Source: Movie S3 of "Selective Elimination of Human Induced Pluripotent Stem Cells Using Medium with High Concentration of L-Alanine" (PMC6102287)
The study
The authors expose undifferentiated hiPSCs and several differentiated human cell types to culture medium with a high concentration of L-alanine, then return them to normal medium, and compare how the cells respond. They also vary the concentration, treatment time, related compounds and temperature.

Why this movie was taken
It belongs to a set of four that film hiPSCs at 37 °C or 4 °C, either when L-alanine medium is applied or when normal medium is put back. This one is the application of L-alanine medium at 4 °C. The cells are the 201B7 hiPSC line, undifferentiated; the related figure uses 1.2 mol/L L-alanine. Single panel, transmitted-light view that looks like phase contrast, with no fluorescent marker described. The printed clock runs from 00:00 to 00:19, probably minutes:seconds, though the unit is not stated. The exact moment of the medium change is not marked. Scale bar 100 µm.

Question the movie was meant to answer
Does the appearance or size of hiPSCs change when L-alanine medium is applied at 4 °C, and if so, how and when?

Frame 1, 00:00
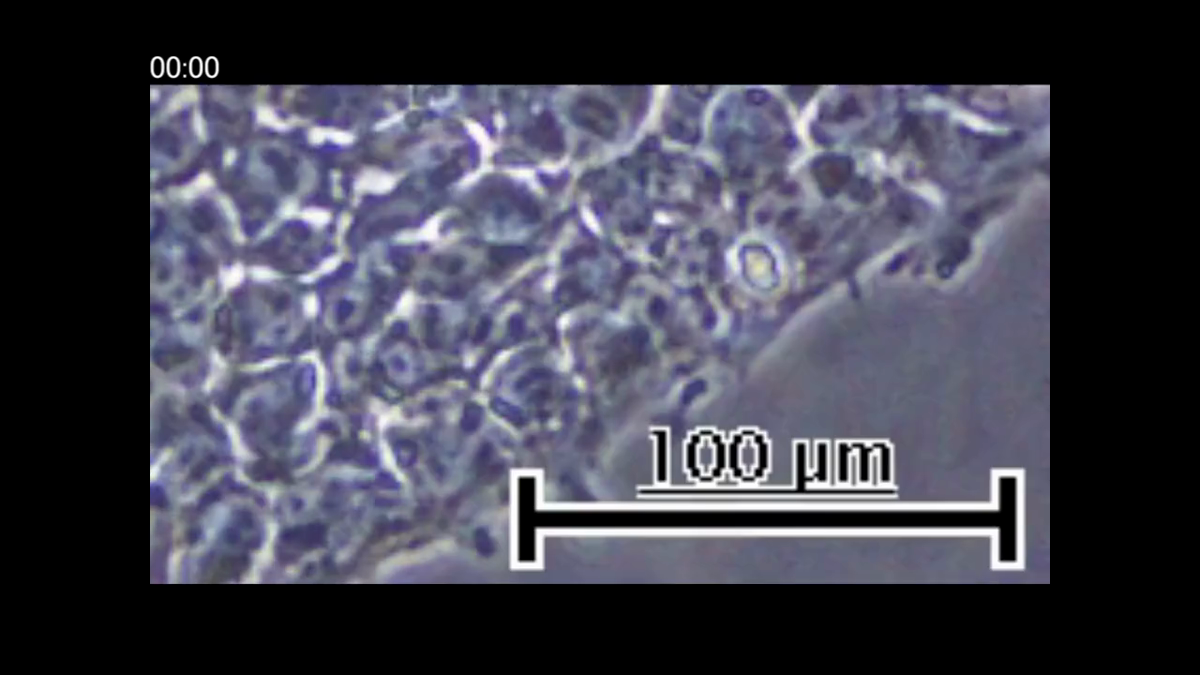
These undifferentiated hiPSCs grow as an epithelial colony, normally held together by E-cadherin junctions and anchored to the matrix by integrins. Here they cover most of the field and end at a continuous margin facing cell-free substrate. Many cells contain dark, compact bodies, probably the prominent nucleoli typical of pluripotent cells, within broad, low-contrast cell bodies.

Cell volume depends on water balance. Na⁺/K⁺-ATPase offsets the pull of trapped solutes, and water crosses the membrane quickly. Adding 1.2 mol/L L-alanine would raise a medium of about 0.3 Osm roughly fivefold, so water should leave and the cells should shrink unless alanine enters as fast. In other human cells, Na⁺-coupled System A carriers such as SNAT2 load neutral amino acids and help restore volume after hypertonic stress (PMC7084684); ASCT2 also carries alanine but as an obligatory exchanger (PMC6131531), so by itself it should add little net solute. Cold should slow carriers and pumps strongly while still letting water leave, so 4 °C helps separate passive shrinkage from transport-dependent swelling or recovery.

At this moment the colony is intact and spread. Bright seams outline many cells, where phase halos mark steep cell edges or narrow clefts; chilling may have loosened or rounded the cells somewhat, but there is no warm comparison here. One rounded, refractile cell near the margin is probably detached, dying or dividing. Because the medium change is unmarked, this is a starting reference rather than a proven untreated state.

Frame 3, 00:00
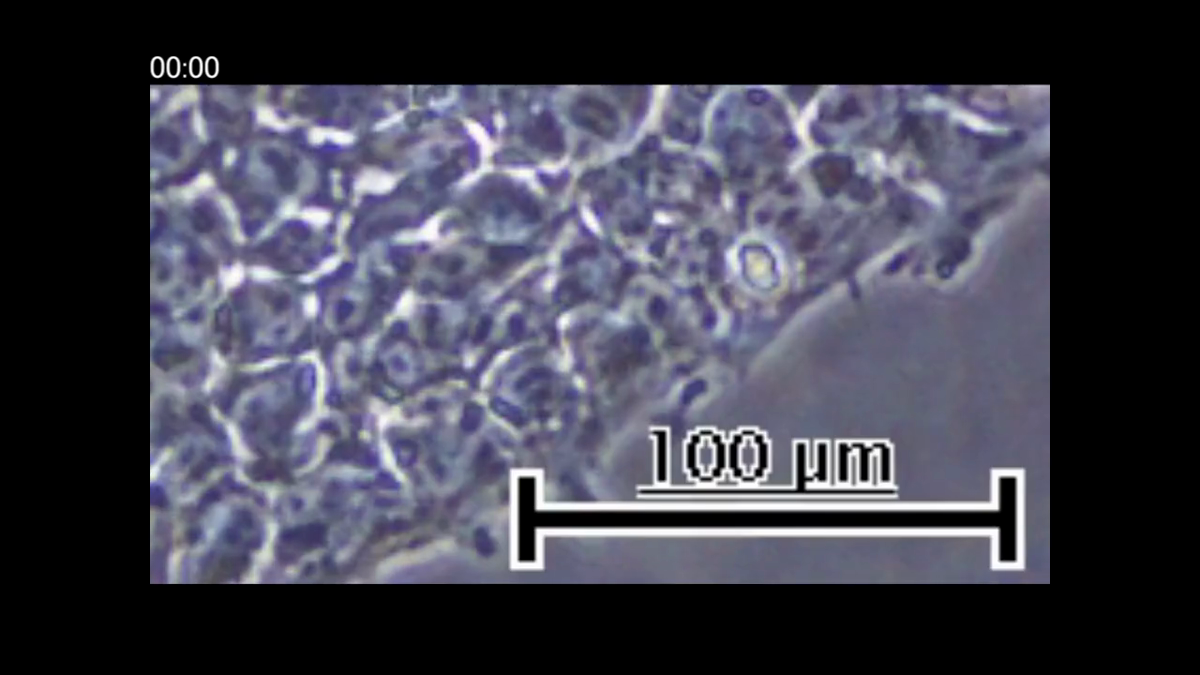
The colony holds its volume and shape over this interval, which lasts less than one tick of the clock. The same narrow clefts separate the same cells, the margin has neither retracted nor spread, and the rounded refractile cell stays in place, so no net swelling or shrinkage is visible.

This does not yet show how the cells handle alanine. In mammalian cells generally, osmotic water loss takes seconds to tens of seconds to become obvious, so the concentrated medium may not have reached these cells, or too little time may have passed. If the clock reads minutes:seconds, even a fast response could be missed here. The unchanged margin and clefts are useful references: water loss should widen the clefts or thin the cells, whereas swelling should tend to close them.

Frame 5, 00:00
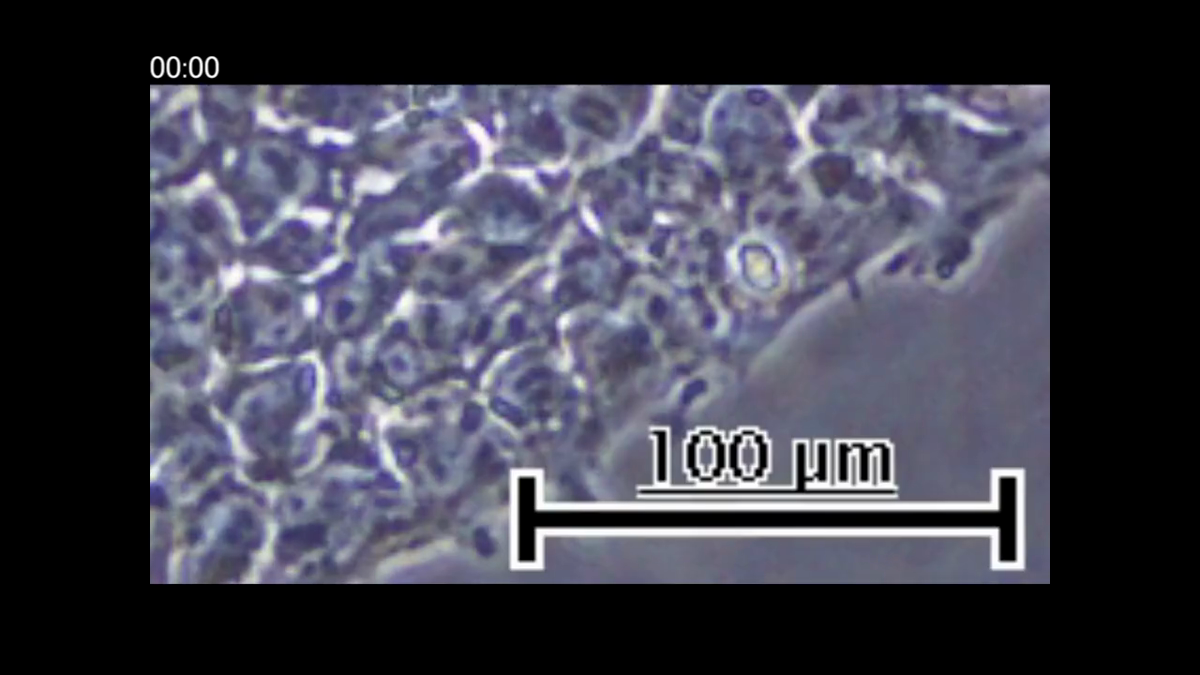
The cells still hold their volume and their contacts: the clefts between neighbours, the colony margin and the rounded refractile cell all keep their outlines, with the clock still inside its first tick. Water and solute fluxes are therefore either balanced, as in cells that have not yet met the alanine, or too recently disturbed to have moved a visible volume.

The margin is the place to watch, because cells there face open medium and should meet the new solute at least as early as cells whose sides are buried in the colony. A short, dark projection on that edge, possibly a retraction fibre or attached debris, also stays fixed. That stillness cannot be credited to the cold slowing actin and myosin, since even warm cells would hardly move over so brief an interval.

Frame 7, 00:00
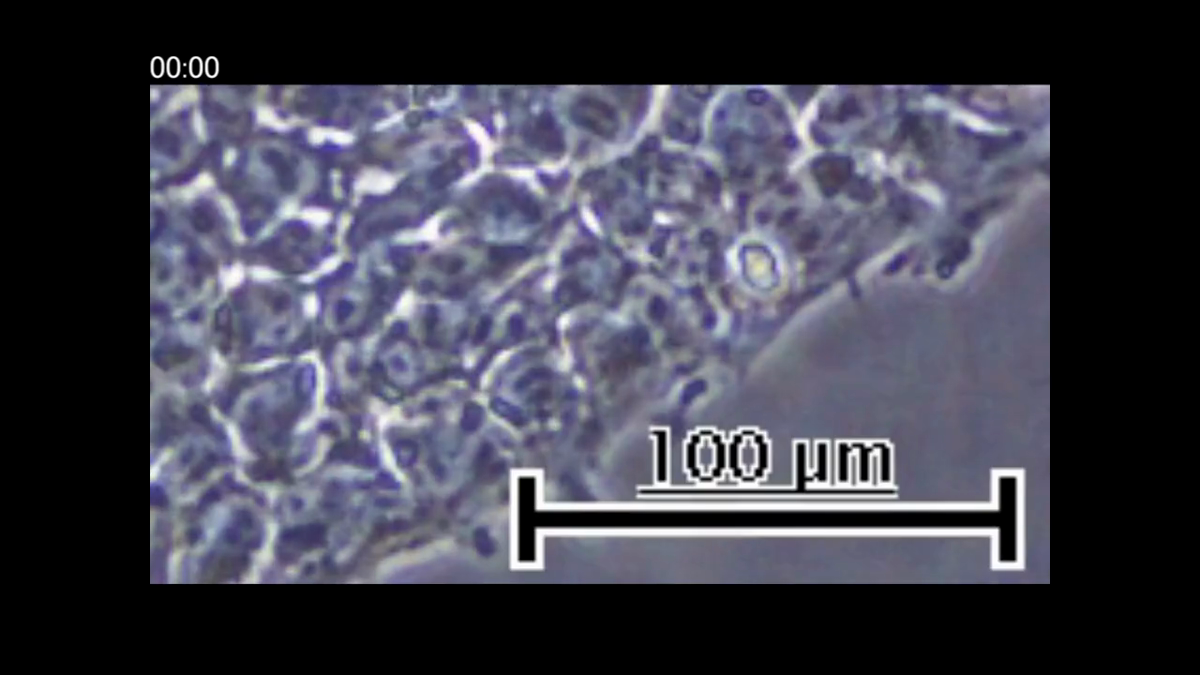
The colony still shows no net water movement: the margin cells, the clefts behind them and the rounded refractile cell keep the same outlines, and the clock has not left its first tick.

The steady contrast adds a weak clue about the medium. Alanine at 1.2 mol/L is roughly 107 g/L, enough to bring the medium's refractive index noticeably closer to that of cytoplasm. Its arrival should therefore weaken the phase halos even before the cells change volume, whereas water loss would concentrate cytoplasmic protein and push contrast back up. The halos along the margin and around the refractile cell do neither, so the solution bathing these cells probably did not change much during this interval. That fits alanine not having arrived yet, but it does not exclude medium that was already exchanged before filming began. The stillness therefore says nothing yet about whether cold hiPSCs resist shrinkage.

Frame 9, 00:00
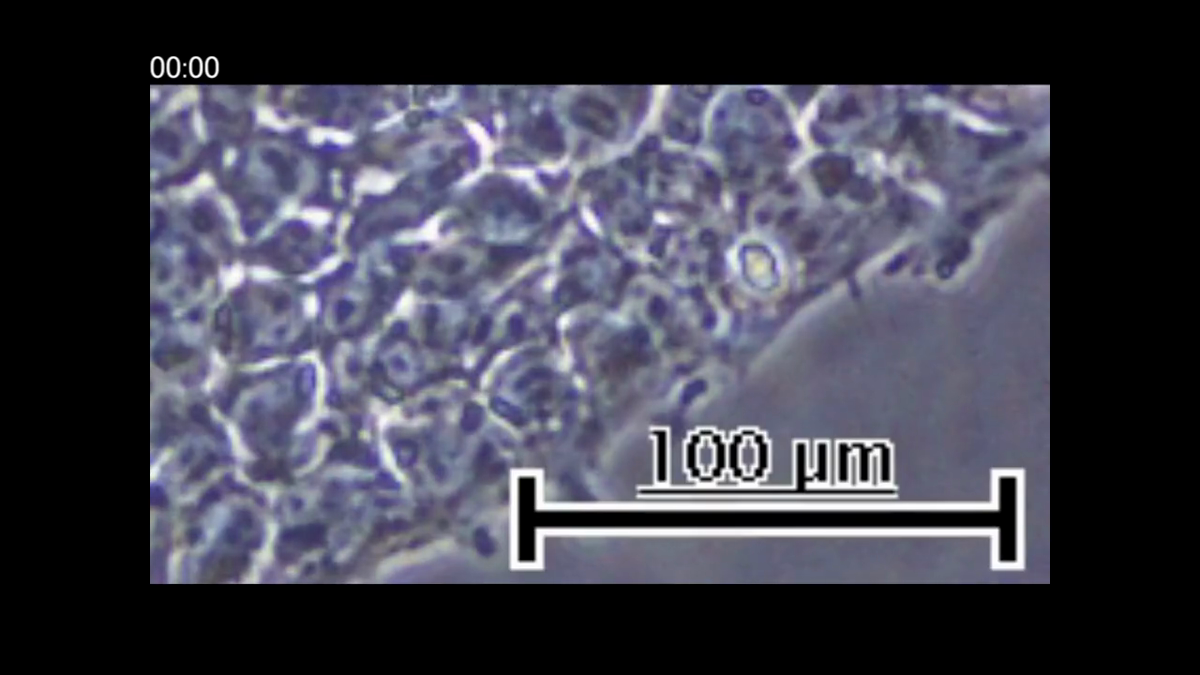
The colony still shows no net gain or loss of water. The clefts between cells, the free margin with its short dark projection, and the rounded refractile cell all keep their outlines and halos, and the clock has not left its first tick.

That tells us only that no visible response has begun. It cannot separate cells that have not yet met the alanine from cells exposed too recently to have lost a visible volume of water, so it is not evidence that cold protects hiPSCs from shrinking.

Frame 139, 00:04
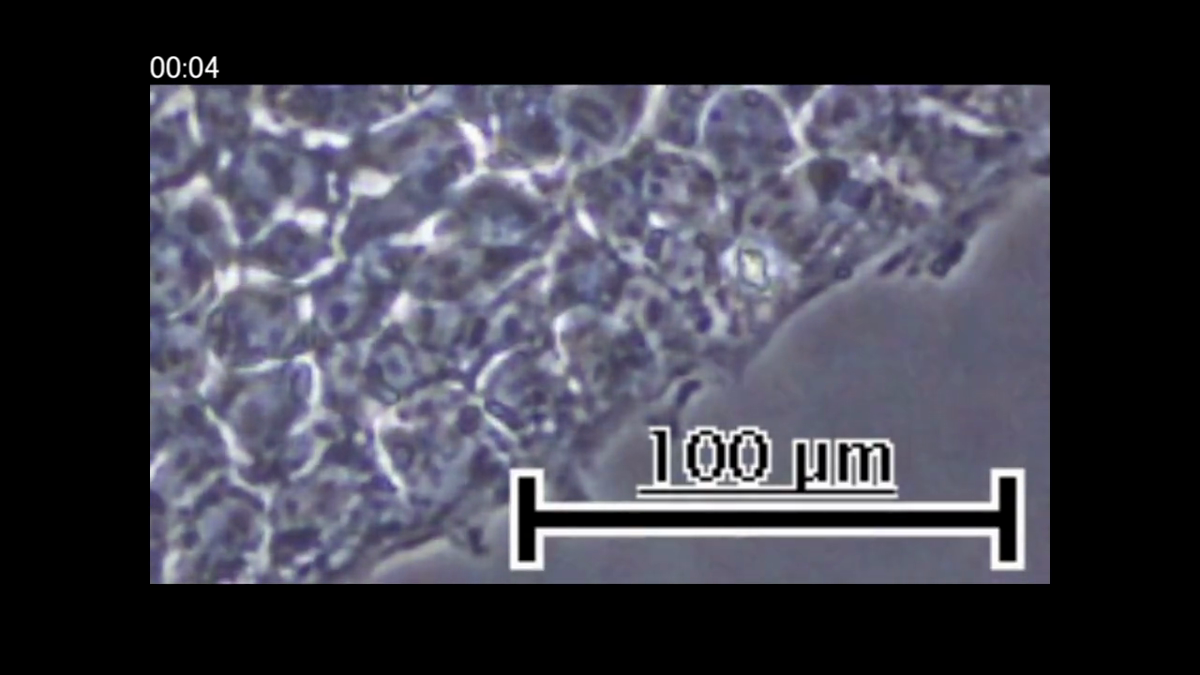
The concentrated medium has almost certainly reached the cells. The colony sits unchanged until late in the 00:02 tick; then, within a fraction of a second, the margin's bright rim loses over half its contrast and the bright centre of the refractile cell goes dark. Water cannot leave that fast, but a medium with a higher refractive index, as alanine would give, lowers cell–medium contrast at once. Brief whiteouts follow through 00:04, as expected from a disturbed liquid surface during a medium change.

Slower changes then fit water loss. The refractile cell regains its bright centre but turns from an oval into a smaller, angular body, its short axis falling from about 7 to 6 µm. It may be dying or dividing, so it need not represent its neighbours. In a margin cell beside it, the first small bright round bodies appear, while the clefts deeper in the colony keep their widths.

The short projection on the margin folds back onto its base during the whiteouts and stays there as a dark, round body, so it is probably a flexible fibre bent by the flow. Swelling is not evident.

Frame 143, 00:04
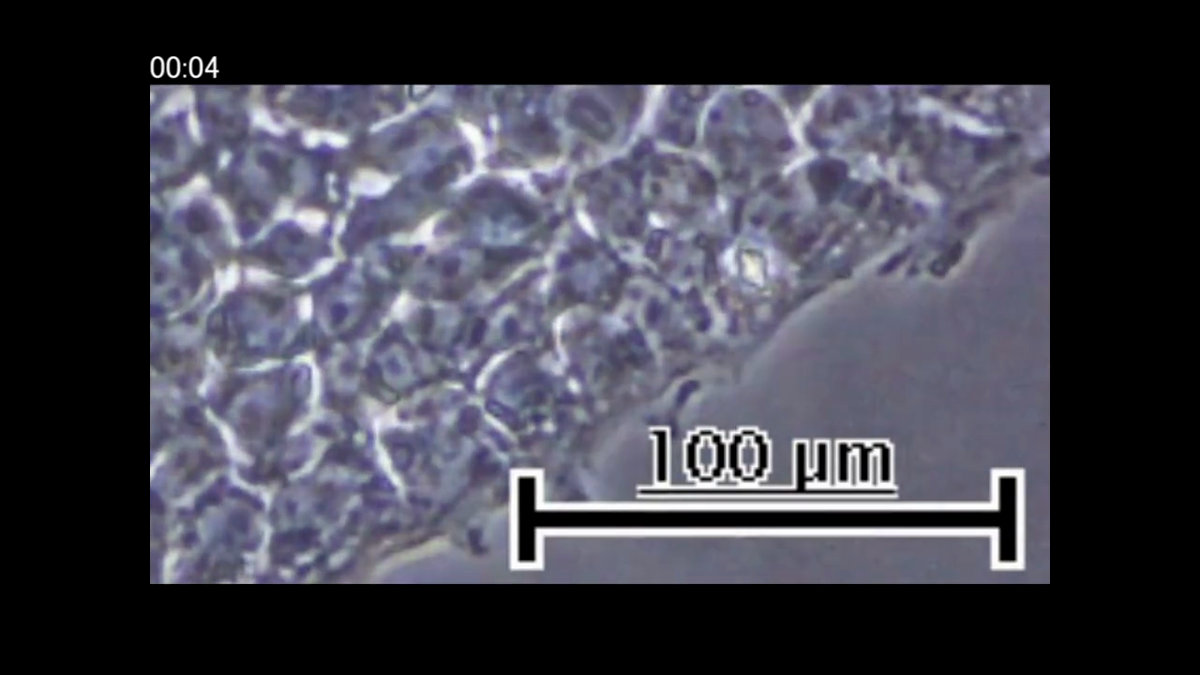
The colony keeps its volume and attachments through another disturbance of the liquid above it: phase contrast briefly washes out and recovers within this same tick, as in the whiteouts just before, probably because the liquid surface is still moving or alanine is still mixing overhead. The cells come out of it with the same clefts, the same free margin and the same small, angular refractile cell, so no further net shrinkage or swelling is visible.

The dark round body left by the folded projection is fainter but still at its place on the margin, so it remains attached to the cell edge. The halos look a little brighter just after the flash, but so does the cell-free substrate, so this is not yet a sign of concentrated cytoplasm. If alanine is still mixing in, the cells may be meeting it in uneven pulses, and their water loss need not be complete. The unchanged footprint still allows loss of height, which this view cannot measure.

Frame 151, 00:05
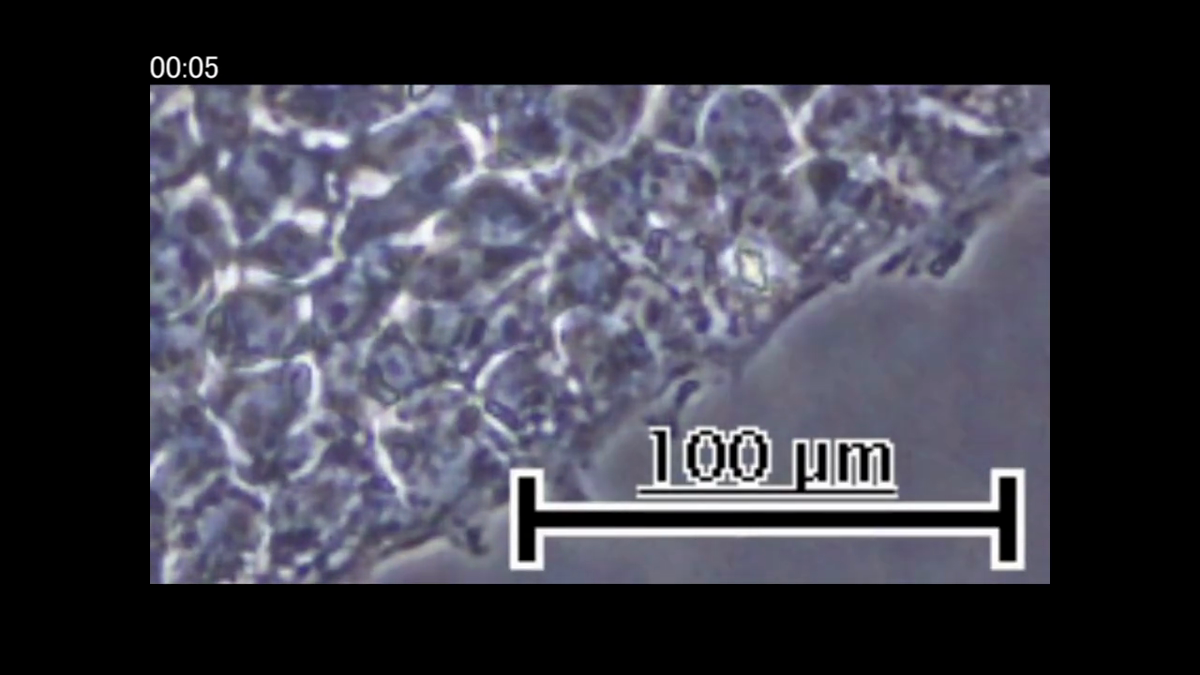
The colony holds its footprint while the liquid over it settles. The thin border of the margin cells darkens from just after the last whiteout, but the cell-free substrate dims at the same time, so most of this is the view recovering rather than cytoplasm becoming denser. The clefts between cells keep their widths and the margin stays in place.

The dark round body on the margin briefly smears and changes outline before settling at the same site, which suggests that medium is still moving past a flexible, attached fibre. The refractile cell stays small and angular, and its centre is slightly brighter, consistent with a little more concentration of its contents.

Water may already be leaving the attached cells by lowering their height, but nothing here measures that. No swelling is visible, so there is no sign that alanine entry is restoring volume in the cold.

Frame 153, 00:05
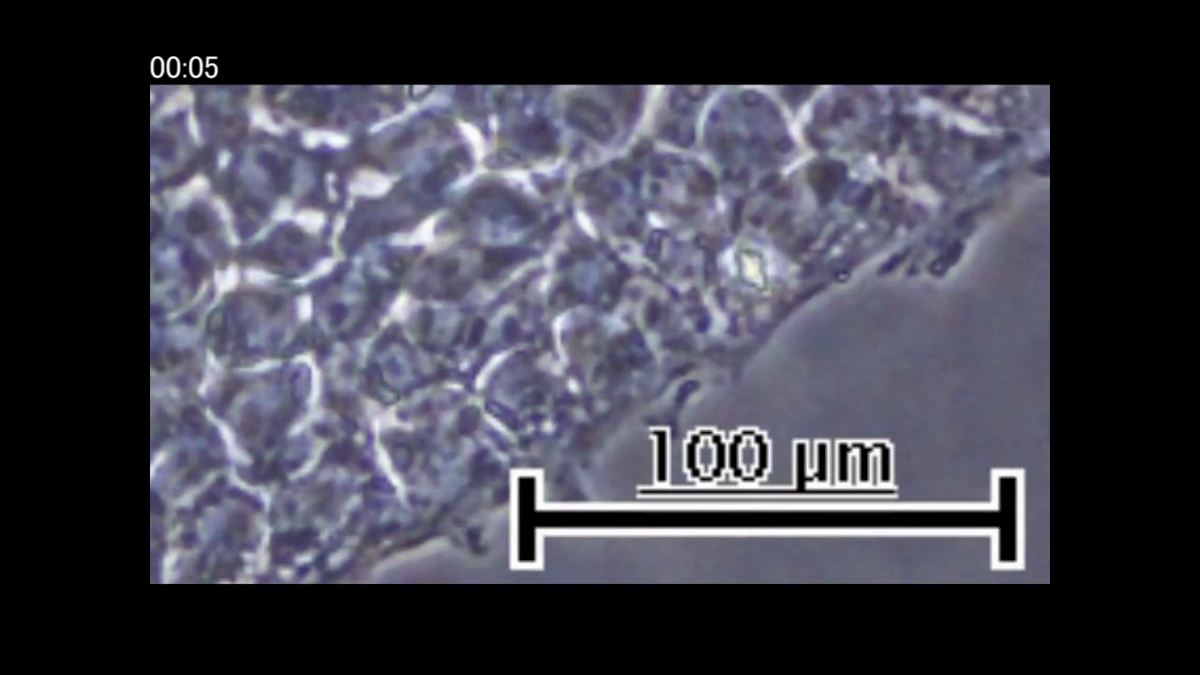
The colony shows no further visible water loss or gain over this fraction of a clock tick. The cells keep the same clefts and free margin, the refractile cell stays small and angular, and the border of the margin cells neither deepens nor fades. Only the small round body on that border changes, gaining a crisp bright centre while everything around it stays still. It is probably the folded projection turning slightly in medium that has not yet come to rest.

The pause does not show that the cells have reached osmotic equilibrium, because even fast water efflux would move little volume in so short a time. Nor does it reveal whether alanine is entering: carrier-driven uptake, probably slowed by the cold, would need much longer to restore volume visibly.

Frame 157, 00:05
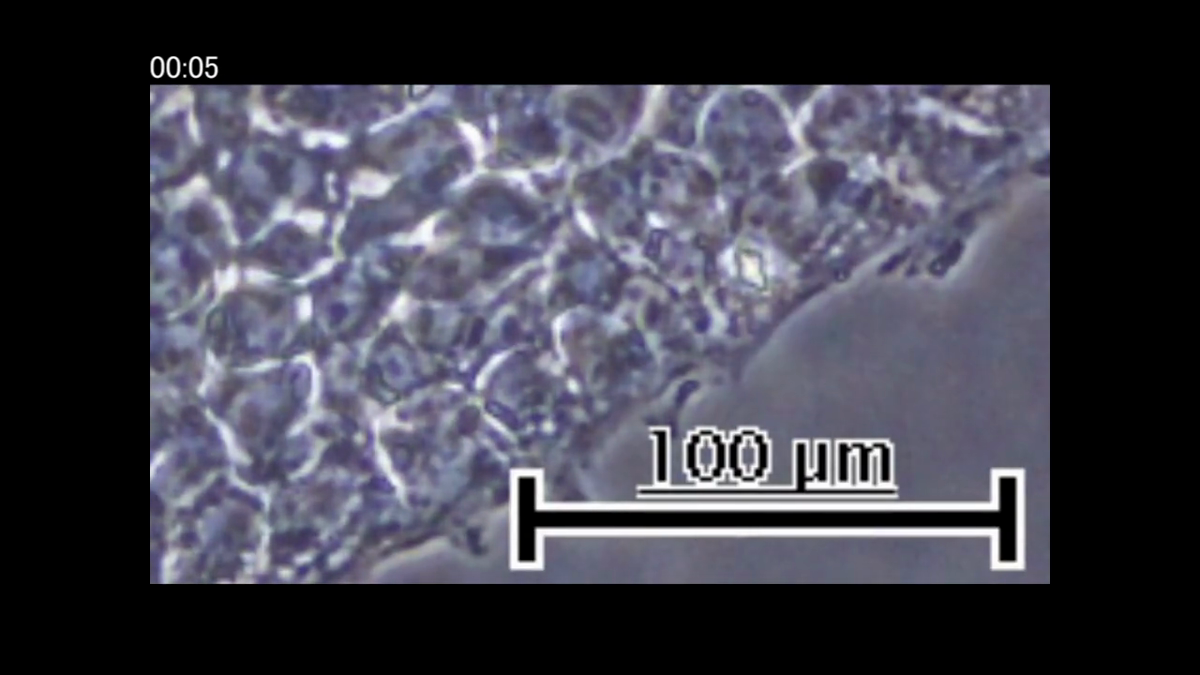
The colony shows no further visible gain or loss of water over these few frames, still within the 00:05 tick. The clefts between cells keep their widths, the free margin stays attached in place, and the refractile cell remains small and angular. The round body on the margin loses its crisp bright centre again without leaving its site, as an attached, flexible fibre would while the medium comes to rest.

The refractile cell's persistent angular shape means it has not visibly regained volume. That is uninformative about cold tolerance so far: in other mammalian cells, active recovery from shrinkage through ion uptake by NHE1 and NKCC1 usually takes minutes even when warm, and alanine uptake would also need longer than this. Slow water loss through a fall in cell height could still be continuing below what this view can resolve.

